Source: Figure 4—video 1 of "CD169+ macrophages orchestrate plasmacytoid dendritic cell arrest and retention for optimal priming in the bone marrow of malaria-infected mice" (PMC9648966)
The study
The authors use two-photon intravital microscopy of the tibial bone marrow in living, anaesthetised mice to study how plasmacytoid dendritic cells (pDCs) behave around CD169+ macrophages during severe blood-stage malaria (Plasmodium yoelii YM, Py YM).

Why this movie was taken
It tests the role of Gαi-protein-coupled receptor signalling, which many chemotactic receptors use. WT PTCRA-EGFP reporter mice were infected with Py YM and given PBS (control, left panel) or pertussis toxin (PT, a blocker of Gαi signalling, right panel) at the time of infection, then imaged 36 h later. Green: EGFP, marking pDCs. Red: CD169+ macrophages (MP), labelled by intravenous anti-CD169-PE antibody 16 h before imaging. The paper does not say what yellow or orange signal represents. Stacks had 5 µm slices over 50 µm depth; whether this is a projection is not stated for this movie. Contrast and saturation were enhanced for display. Scale bars 30 µm. Each panel has its own clock (h:mm:ss.ms), left at top right, right at bottom right; both start at 0, ending near 28 min (left) and 31 min (right).

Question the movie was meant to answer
How do the movement and shape of pDCs, and their position relative to CD169+ macrophages, compare between PBS- and PT-treated infected mice?

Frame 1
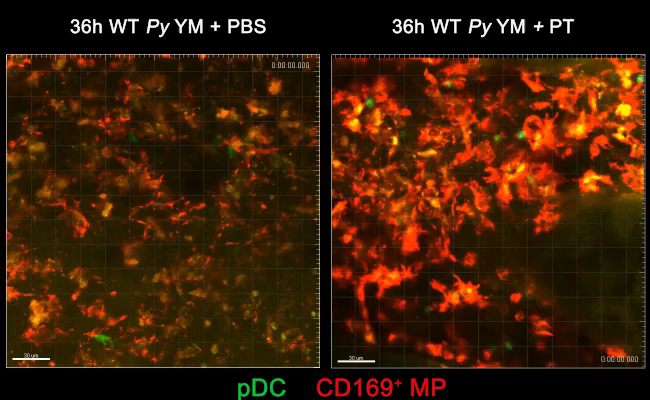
Bone marrow holds plasmacytoid dendritic cells (pDCs), which sense nucleic acids and can release large bursts of type I interferon, among a resident network of branched CD169+ macrophages. Earlier work on severe *P. yoelii* YM infection identifies marrow pDCs as a major early interferon source and implicates CD169+ macrophages in their activation. Leukocytes commonly find partners through chemokine receptors coupled to Gαi, which signal to the actin machinery that polarises and moves the cell. Pertussis toxin ADP-ribosylates Gαi and uncouples it from those receptors, so the experiment asks whether pDCs need this input to move, take shape and position themselves near macrophages.

At 36 h, the macrophages form a ramified, uneven meshwork in both mice. In the PBS mouse, the clearest EGFP+ pDC is elongated and irregular, lying beside macrophage processes, with dimmer pDCs elsewhere. In the toxin-treated mouse, the identifiable pDCs are small and compact; some sit in gaps, while one abuts a large, curved macrophage. This suggests less polarisation, but few cells are clear and motility cannot be judged yet. The denser, brighter macrophages there may reflect the field, antibody delivery or display settings. Signal mixed with CD169 could be autofluorescence, spectral overlap or overlapping or ingested material, so I do not count it as pDCs.

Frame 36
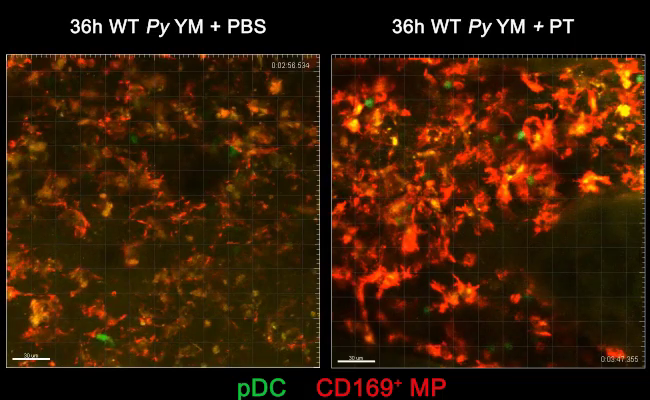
The pDCs hold their positions in both mice over these first three to four minutes. A leukocyte crawling at 5 µm/min would have covered about 15 µm or more, half the scale bar, yet the bright PBS pDC stays beside the same macrophage processes with only slight changes in its irregular outline. In the toxin-treated mouse, the compact pDC against the curved macrophage keeps its place and shape, as does the one among macrophages toward the opposite side.

The same stillness could have different causes. Control pDCs may be held by adhesion or activating signals near macrophages, while toxin-treated pDCs may lack the Gαi input that drives polarised crawling. Position alone cannot separate these, and proximity does not prove contact. Some dim toxin-treated pDCs brighten or fade in place, probably from small depth shifts, since nearby macrophage detail changes too. The macrophage network otherwise stays put, as expected of resident cells.

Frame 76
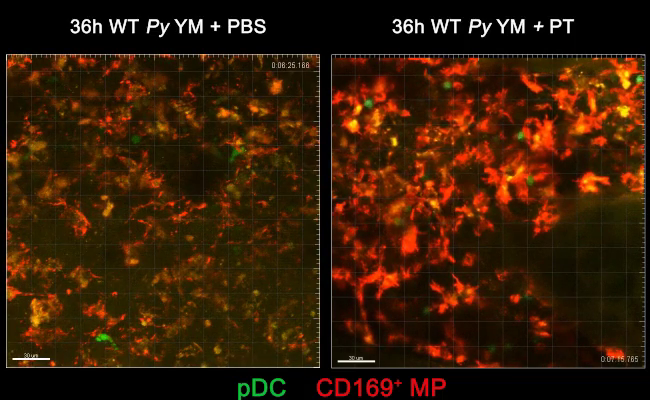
Control pDCs are now reshaping more than they travel, which begins to separate them from most of the toxin-treated cells. Over about three and a half minutes, the bright PBS pDC stays beside the same macrophage processes but sends a narrow process out of one end, mostly in the last two minutes. A second pDC, next to macrophage processes at the edge of a marrow gap, changes from a faint patch to a brighter, elongated, angular cell. Some of that brightening could be the cell moving into the imaged depth. Shape change without displacement suggests an active actin cortex in cells that are locally probing or tethered, though neither is shown directly.

Most toxin-treated pDCs remain compact and in place, including the one against the large macrophage. That fits weak polarisation without Gαi input, while their persistent proximity shows that immobility alone does not mean separation from macrophages. One faint EGFP+ cell, probably a pDC, is an exception: it lies flattened between macrophages. The altered outline of the large macrophage probably reflects a small depth shift, since neighbouring macrophage detail softens too.

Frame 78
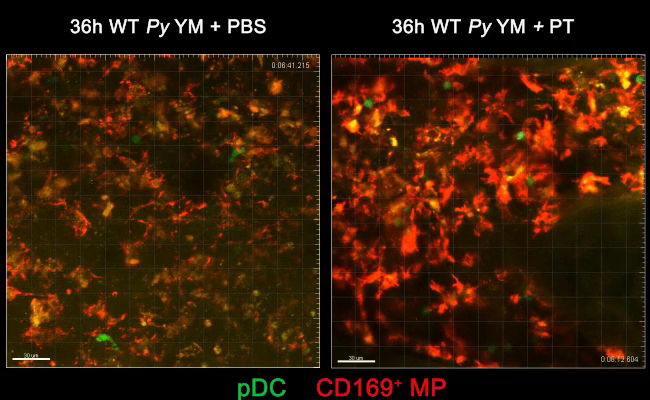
The pDCs in both mice stay where they were, and the interval is too short to show more: the PBS clock has advanced only about 16 seconds and the toxin clock about 57. The bright control pDC keeps its irregular body beside the same macrophage processes, with its new process still present, and the one at the edge of the marrow gap stays angular, so these forms have at least not collapsed between scans.

In the toxin-treated mouse, the pDC beside the curved macrophage brightens and looks fuller without leaving its place. EGFP is a stable protein and should not build up that much within a minute. The macrophage's curved process dims over the same scans, so the imaged depth has more likely shifted toward the pDC and away from that process, which supports the earlier depth-shift reading. The pDC remains compact with no clear leading extension, consistent with weak polarisation when Gαi is blocked, though one minute of stillness is little evidence of arrest.

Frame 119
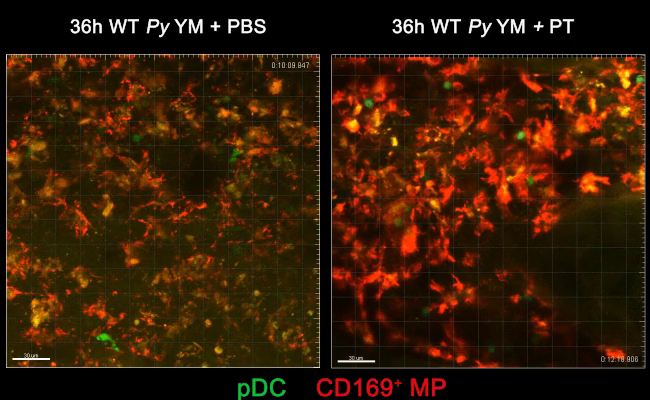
Control pDCs keep remodelling in place. The brightest pDC builds up the process it began earlier, which now reaches roughly 15 µm from the centre of its body and ends in a small swelling, while the body stays beside the same macrophage processes. The pDC at the edge of the marrow gap loses its broad, angular side and becomes a narrower, uneven body along the same macrophage processes. Extension in one cell and retraction in another probably reflect local actin assembly and contraction in cells that are surveying or held in place, though a small depth change could contribute. A third, fainter control pDC stays small and rounded, so irregular shape is not universal there.

In the toxin-treated mouse, most pDCs remain compact and fixed for about four minutes, including those touching or overlapping large macrophages in the image. The faint, flattened cell between macrophages is still elongated, so compactness is not universal there either. The steady outlines of the others strengthen the case for weak protrusive activity without Gαi input, but also show that loss of this input has not cleared pDCs from macrophage-rich areas.

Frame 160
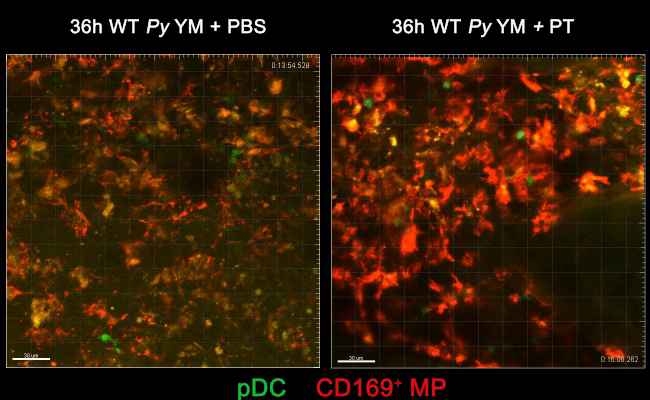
The brightest control pDC holds its long process through most of this interval, then in about the last minute draws in the blunt end of its body. It becomes a more compact mass while the thin process keeps its small terminal swelling. The body stays beside the same macrophage processes. Probably actomyosin contraction gathers the cell body while the tip of the process stays attached. The process could be a trailing tail or a probing arm, and without net travel the two cannot be told apart. Part of the narrowing could also be the cell leaving the imaged depth.

The faint control pDC that had been small and rounded stretches toward neighbouring macrophages, and its centre shifts about 3 µm relative to them, so this cell is probably beginning to creep. The gap-edge pDC remains uneven and in place.

Most toxin-treated pDCs keep their compact outlines and their positions beside macrophages for nearly four more minutes. The contrast therefore includes both shape change and a little displacement, which fits Gαi input supporting protrusion, though few cells are being compared.

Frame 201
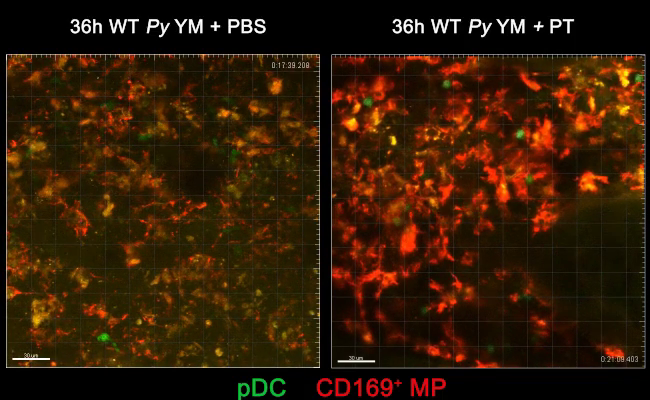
The brightest control pDC now holds a compact, rounded body beside the same macrophage processes. Its thin process loses about a third to a half of its brightness and much of its terminal swelling, mainly between about 14 and 15 and a half minutes, yet the tip stays where it was. The process has therefore thinned more than retracted, perhaps because cytoplasm drains into the body while the tip stays attached, though a shift out of the imaged depth could contribute. The fainter control pDC stretches into a flatter, longer shape and creeps a further 2 to 3 µm along the macrophages. The gap-edge pDC becomes dimmer. Two other pDCs become clearer, one at the border of a macrophage cluster and a narrow one within the gap, but I cannot tell whether they migrated in or only entered focus.

In the toxin-treated mouse, most pDCs stay rounded and in place for about five minutes, both beside macrophages and in gaps, with only slight brightness changes. That longer stillness strengthens the link between Gαi blockade and weak protrusion. It does not show that the cells are bound to macrophages, because a cell unable to crawl would also stay put.

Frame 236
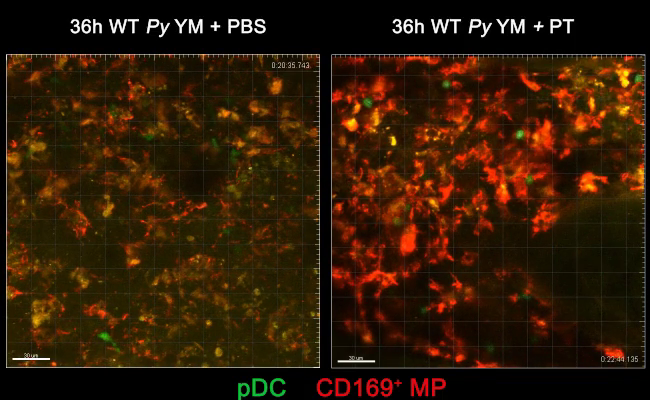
Some control pDCs now move as well as reshape. The pDC at the border of the macrophage cluster slides about 6 µm onto that cluster in roughly a minute and a half, around 19 to 20 minutes. That approaches ordinary leukocyte crawling speed, although one cell fading as a neighbour comes into focus could look similar. The fainter pDC creeps about 3 µm further along its macrophages and shortens.

The brightest control pDC stays anchored beside the same macrophage processes. Its body tapers toward the thin process, which brightens for a time with its tip still in the same place, so this looks like a lasting process that varies in thickness or depth. The gap-edge pDC beside macrophage processes dims, while the separate narrow pDC within the gap becomes clearer.

The brighter toxin-treated pDCs remain rounded and fixed, both near macrophages and in gaps. Only about a minute and a half passes on their clock, so this adds modestly to the evidence that they protrude little without Gαi input.

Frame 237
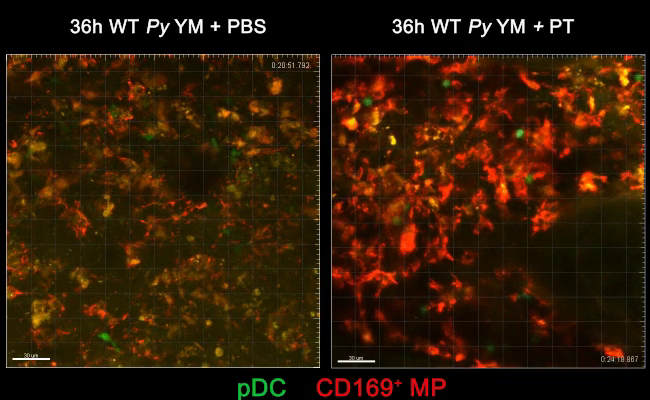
The pDCs in both mice hold position and shape, and the two clocks give this different weight. The PBS clock advances only about 16 seconds, so the brightest control pDC still having its thin process beside the same macrophage processes shows only that this process persists from one scan to the next.

The toxin-treated pDCs pass another minute and a half without travelling or extending a new process. The bright one in a gap beside a large macrophage looks slightly fuller but stays rounded, and another remains over macrophage signal. The neighbouring macrophage loses some of its mixed signal and changes outline over the same interval, so a small depth shift probably explains both changes better than swelling or new contact. The persistent rounding still fits weak polarisation without Gαi input. It also shows that these pDCs can remain near macrophages without visible probing, although image overlap does not establish membrane contact.

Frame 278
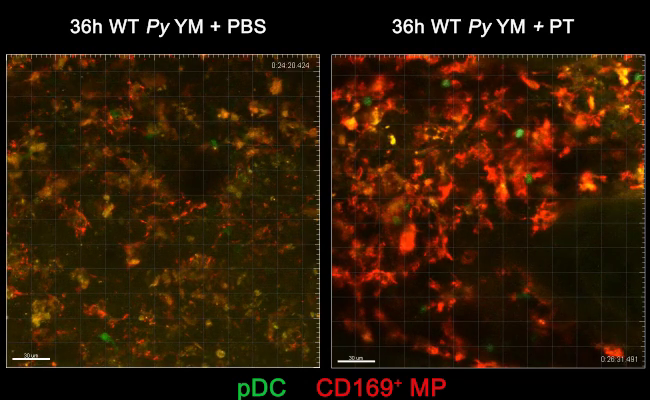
The brightest control pDC keeps its thin process, but the process grows fainter and is close to background around 24 minutes. Its tip does not draw back, and the body stays beside the same macrophage processes. Thinning or a slow shift in depth fits this better than retraction, since the whole cell is dimming too.

Two different pDCs share the nearby gap. The one beside macrophage processes at its edge fades almost from view. The narrow one within the gap brightens, then shortens into a rounder body without leaving its site. One cell fading while a neighbour brightens is hard to explain by a uniform depth shift, so actomyosin contraction may round up the second cell, although each cell could still tilt or move in depth. The pDC that slid onto the macrophage cluster stays there.

The brighter toxin-treated pDCs stay rounded and in place, near macrophages and in gaps. The faint cell flattened between macrophages stays elongated. Their clock runs to about 28 minutes and then steps back to 26:31, because some scans are shown out of order, so the last frame adds less evidence than the playback suggests.

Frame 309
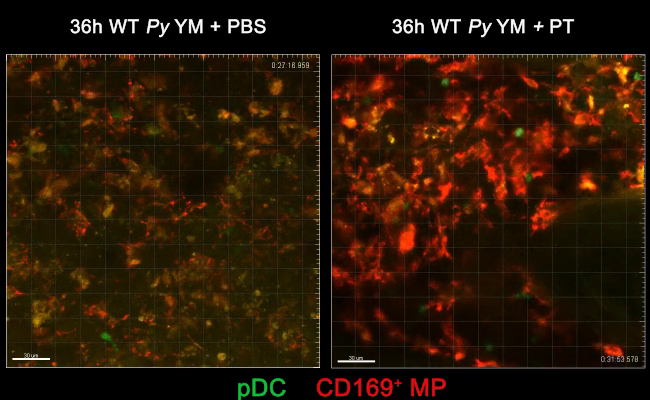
The brightest control pDC still carries its thin process, dim but with the tip where it has been since about 7 minutes, while its body stays beside the same macrophage processes. A single process held for some 20 minutes suggests a cell anchored at both ends more than repeated probing. The narrow pDC within the gap loses most of its brightness and a faint EGFP patch appears about 5 µm nearer the macrophages at the gap edge. This is probably the same cell creeping while it leaves the imaged depth, since intermediate scans link the two positions and EGFP is too stable to be lost that fast in an intact cell. Two fainter control pDCs remain over macrophage signal.

The brighter toxin-treated pDCs stay rounded and in place for about five minutes on an uneven clock. At least one fades gradually without travelling sideways, which, with softening macrophage detail nearby, suggests a depth shift. The faint, flattened one stays stretched along macrophages.

Over the movie, neither group shows clear long-range migration. Control pDCs reshape and creep more, consistent with Gαi-dependent polarisation, yet toxin-treated cells remain near macrophages. With few cells followed and one mouse per panel, this cannot show whether Gαi signalling was needed to bring them there.

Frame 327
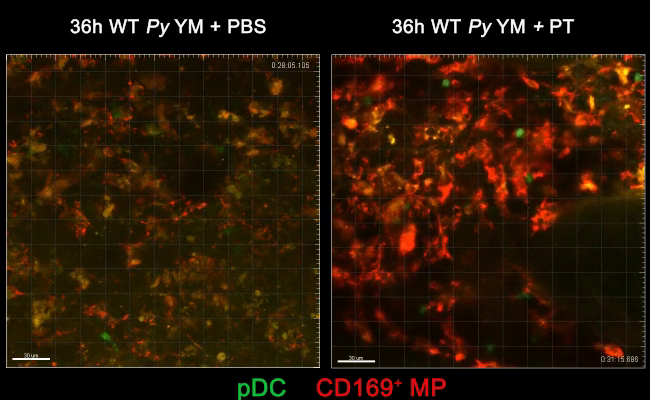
The pDCs in both mice stay in place, and little new time passes to test them. The PBS clock steps back and replays before reaching 28:05, so it adds only about 48 seconds. The brightest control pDC keeps its body beside the same macrophage processes, with its thin process still faintly present and unchanged in position. The faint pDC that shifted toward the gap edge also stays where it was.

The toxin clock reads 31:15, earlier than the 31:53 already seen, so its rounded, stationary pDCs add no new evidence of weak protrusion without Gαi input. One dim pDC looks clearer than before, but in clock order this precedes its fading, so it has not returned.

The earlier conclusion stands. Control pDCs include anchored, elongated cells and slowly creeping ones, most toxin-treated pDCs stay rounder and fixed, and neither group clearly migrates far. Some toxin-treated pDCs remain near macrophages, so blocking Gαi has not excluded them from that neighbourhood, though contact and how they arrived remain unresolved.

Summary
Marrow pDCs are a major interferon source in severe *P. yoelii* infection and need CD169+ macrophages to prime them. Earlier imaging found that they hop between macrophages in uninfected mice but arrest, elongate and cluster with macrophages after infection [PMC5085251]. Chemokine receptors coupled to Gαi can signal to actin to polarise and move such cells; pertussis toxin blocks that input.

In the PBS mouse, the brightest pDC stayed beside the same macrophage processes. It extended one thin process between about 4 and 8 minutes, drew in its blunt end from about 13 minutes, and kept the process, thinner and dimmer, to the end. Actin assembly and contraction probably drive these changes. Other control pDCs moved a little: a fainter one crept about 12 µm relative to stationary macrophages by 23:30, and one slid about 6 µm onto a macrophage cluster around 19 to 20 minutes.

Most toxin-treated pDCs stayed rounded, and the trackable ones moved less than about 2 µm relative to their neighbours in 31 minutes. One faint cell was elongated between macrophages. Some lay near macrophages and others in gaps. Changes in brightness there are better explained by depth shifts.

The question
The movie answers partly. For shape, control pDCs are more irregular and change more (left clock 6:41, 13:54, 17:39), while most toxin-treated pDCs are compact and steady (right clock 8:12, 21:09, 24:18), with one exception. For movement, some control cells creep or slide over several micrometres (6:41 to 20:51), against almost none with toxin; neither group shows fast, long-range migration. Infection alone largely arrests pDCs, so stillness with toxin need not come from Gαi loss. In inflamed mouse lung, the toxin only slowed T cells, from 2.4 to 2.0 µm/min [PMC5647329]. For position, pDCs lie near macrophages in both mice, so toxin did not abolish proximity, but contact and frequency are unresolved. Few cells, one field per treatment, depth shifts and scans shown out of order limit the comparison. The PBS field is also the infected wild-type panel of Figure 3—video 2, flipped, so the two are not independent controls. Systemic toxin also cannot show that Gαi acts within pDCs.

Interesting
1. The brightest control pDC holds one process with its tip in the same place for about 20 minutes while its body contracts. It may be anchored at both ends by adhesion to macrophages or matrix. Confidence is high for the persistence and low for the cause. Thinner optical sections with integrin blockade or an actin reporter would test this.

2. Control pDCs seem mixed: one is anchored beside macrophage processes while others creep or slide toward macrophages. Local macrophage contact or activation state might set the difference. Confidence is moderate for the movement and low for the cause. Three-dimensional tracking, with an interferon reporter and with macrophages depleted, would test it.

3. Macrophages look larger, brighter and denser in the toxin-treated mouse from the first frame. Earlier work found that most CD169+ marrow macrophages are lost between 24 and 36 hours of this infection [PMC5085251], so toxin might preserve them by altering infection or macrophage activation, or might change antibody delivery. Either would complicate a pDC-only reading. Confidence is low, since field and display could explain it. Parasite counts, matched imaging settings, CD169 flow cytometry and genetic loss of Gαi signalling only in pDCs would separate these.

